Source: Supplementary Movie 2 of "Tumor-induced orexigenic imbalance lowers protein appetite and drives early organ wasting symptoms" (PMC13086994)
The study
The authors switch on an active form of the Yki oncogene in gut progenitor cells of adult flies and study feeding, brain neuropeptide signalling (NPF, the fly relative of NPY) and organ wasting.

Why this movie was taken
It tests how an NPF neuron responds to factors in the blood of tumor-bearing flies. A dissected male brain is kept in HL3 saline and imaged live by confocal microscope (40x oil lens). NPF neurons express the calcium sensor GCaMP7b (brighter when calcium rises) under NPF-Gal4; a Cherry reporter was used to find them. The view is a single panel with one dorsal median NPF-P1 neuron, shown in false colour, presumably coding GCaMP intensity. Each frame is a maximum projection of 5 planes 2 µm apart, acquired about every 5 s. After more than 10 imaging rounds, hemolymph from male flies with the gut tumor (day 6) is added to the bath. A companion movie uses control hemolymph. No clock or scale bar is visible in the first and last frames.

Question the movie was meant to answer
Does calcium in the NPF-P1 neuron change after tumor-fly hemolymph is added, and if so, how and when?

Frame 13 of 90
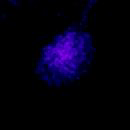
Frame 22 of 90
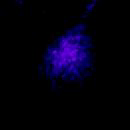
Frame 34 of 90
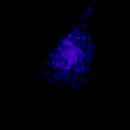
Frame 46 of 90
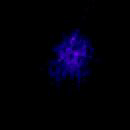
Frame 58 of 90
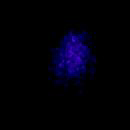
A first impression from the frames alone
Fast dip followed by a lasting failure to rebound. The frames show a flat GCaMP7b baseline for about a minute and an abrupt fall between frames 12 and 16. A slower fade follows to about 40% of the displayed starting level by about frame 41, and the soma is still near half at frame 90. According to the earlier notes, companion neurons given control hemolymph also dip over the same rounds but recover and finish above baseline. So the specific effect of tumor blood may be the missing rebound, not the dip. Inference: ordinary hemolymph may both disturb and then excite this cell, with tumor factors inhibiting it, removing an excitatory input or blocking that later excitation. Lack of an excitatory nutrient or hormone in tumor blood would look the same as an added inhibitor.

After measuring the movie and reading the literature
Tumor blood weakens a feeding neuron's calcium rise
When blood from tumor-bearing flies was added, this feeding neuron dimmed quickly and stayed dim, while neurons given normal blood usually recovered and brightened, but the paper already reports this contrast, and the filmed cell appears to be the most extreme of its five tumor-blood cells.

The NPF-P1 neuron is linked to hunger, and this experiment asks whether blood from tumor-bearing flies silences it. Tests needed to assign cause come first: saline-only addition, a Cherry ratio and mixed blood. None can be run on these files. What is seen is dimming of one neuron; calcium, factor and mechanism are inferred.

The dimming is real. Displayed brightness falls by about a third between frames 12 and 16, slides to about 40% of baseline by frame 41, and is near half at frame 90. Its size is misleading. The soma moves about 7 pixels, its left flank nearly vanishes while the centre and right keep about half, and up to a quarter of soma pixels reach the black floor. Allowing for movement and clipping leaves losses of roughly 20-25% at the dip and 30-35% later; without a black-level correction they would be 35% and 55%. The same fit correctly recovers steady baselines in six movies and the rises in Movies 1, 3 and 4. Axial focus change remains possible.

All five companion movies also fall. Two of two control cells and the one upd3 cell later exceed baseline; neither of two ImpL2 cells does. Movies 2 and 6, which end lowest, also drift most, which speaks for a focus contribution, but Movie 5 hardly drifts and still does not exceed baseline. Pipetting disturbance is visible in Movie 4.

The paper already reports the contrast: a 'post-inhibitory excitation response' to control blood, repressed by tumor blood, with five neurons per condition. Individual traces narrow the claim. All five control cells end above baseline. One of five tumor cells is strongly depressed and matches the corrected Movie 2; two end near zero; two rise into the range of the weaker controls. So the average rise is weakened, not abolished, and lasting depression is not the usual response. Imaging was not blinded.

The proposed 'missing rebound, not the dip' also needs correction, because the mean tumor dip is smaller than the control dip. A smaller dip need not mean a smaller rise: upd3 blood gives a small mean dip and a normal late rise. With three cells, and an upd3 movie that does dip, this is only a lead.

Added inhibitor and missing activator remain undecided; ImpL2, which sequesters insulin-like peptides, could be both. The nearest outside results, insulin suppressing rat NPY-neuron excitation and hemolymph strengthening a crab circuit, are relatives, not matches. This is the paper's own result, shown by an extreme example.

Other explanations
1. ADDED INHIBITOR VERSUS MISSING ACTIVATOR. Untested; no movie separates them. ImpL2 overexpression blood prevents the rise (0 of 2 ImpL2 movies; mean of 3 cells per condition) and ImpL2 sequesters insulin-like peptides (stated in the source), so an added factor may act by removing an activator. Against: no mixing test, no tumor blood lacking ImpL2 tested in this assay in the passages read. ImpL2-type mechanism about 55%; other depleted nutrient or hormone about 25%.
2. FOCUS SHIFT, DRIFT OR LIQUID ADDITION. Real contributor. Movie 4 loses about 60% for one frame, and Supp. Fig. 3j has one-frame spikes from about -0.24 to +0.4. Going against my reading: the two movies that end lowest (2 and 6) are also the two with the largest late drift, 7 and 5 px. Against the rival: Movie 5 drifts 0-1 px and still does not rise above baseline. Probability that drift or focus causes most of this cell's sustained loss: about 30%. It is less likely to explain the group difference.
3. BLEACHING. Pre-addition slope in Movie 2 is -0.03 of baseline per minute and the fall is abrupt. Unlikely as main cause (5%). It may contribute in Movies 5 and 6 (-0.12 and -0.18 per minute), which weakens them as support.
4. TRUE REBOUND driven by the preceding inhibition, with tumor blood failing because it inhibits less. For: larger mean dips in controls. Against: upd3 blood has a small mean dip (about -0.07) but a control-sized late rise (about 0.2; n=3). Against that objection: the single upd3 movie does dip, fitted factor 0.75-0.85. About 20%.

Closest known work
NEAREST: PMC13086994 (source; opened). Same cells, treatment and conclusion, with means and individual traces. What is left as new: only the explicit added-inhibitor/missing-activator alternative with its mixing test, and the unremarked separation of dip and late rise; no new phenomenon in the movie.
PMC3249454 (opened, passages only): insulin suppresses ghrelin-evoked calcium rises in isolated rat arcuate neurons, mostly NPY cells. Same: a circulating factor blocks excitation of NPY-family neurons. Different: animal, purified hormone, and opposite insulin direction to the source model.
PMC12450063 (opened, passages only): crab hemolymph strengthens a neuropeptide's action on an isolated circuit. Same: natural hemolymph applied to isolated neural tissue. Different: species, circuit, readout, no tumor.
PMC5369665 (abstract only): a fat-derived metabolite inhibits feeding through fly NPF neurons; no tumor blood assay.
PMC8089096 (abstract only): hemolymph glucose activates fly satiety neurons; a different neuron with the opposite feeding role.

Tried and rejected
Raw RGB sum as intensity: replaced by colour-table inversion.
Whole displayed loss as calcium: rejected, since motion and clipping inflate it.
Whole loss as lateral drift: rejected, since the step at frames 13-16 comes with 1-2 px of fitted movement and the fit leaves a loss at every offset tried. Axial drift could not be tested.
Duplicate frames and saturation: none in Movie 2. The method does pick up Movie 4's one-frame collapse and the rises in Movies 1, 3 and 4. The fit is poor for the Movie 4 rise (error 89-185), so its size is uncertain.
Cell-by-cell dip/rise correlation from the figures: not done, traces overlap.
Literature searches: no earlier tumor-blood calcium assay on feeding neurons among the results returned; the search matches titles and abstracts only.

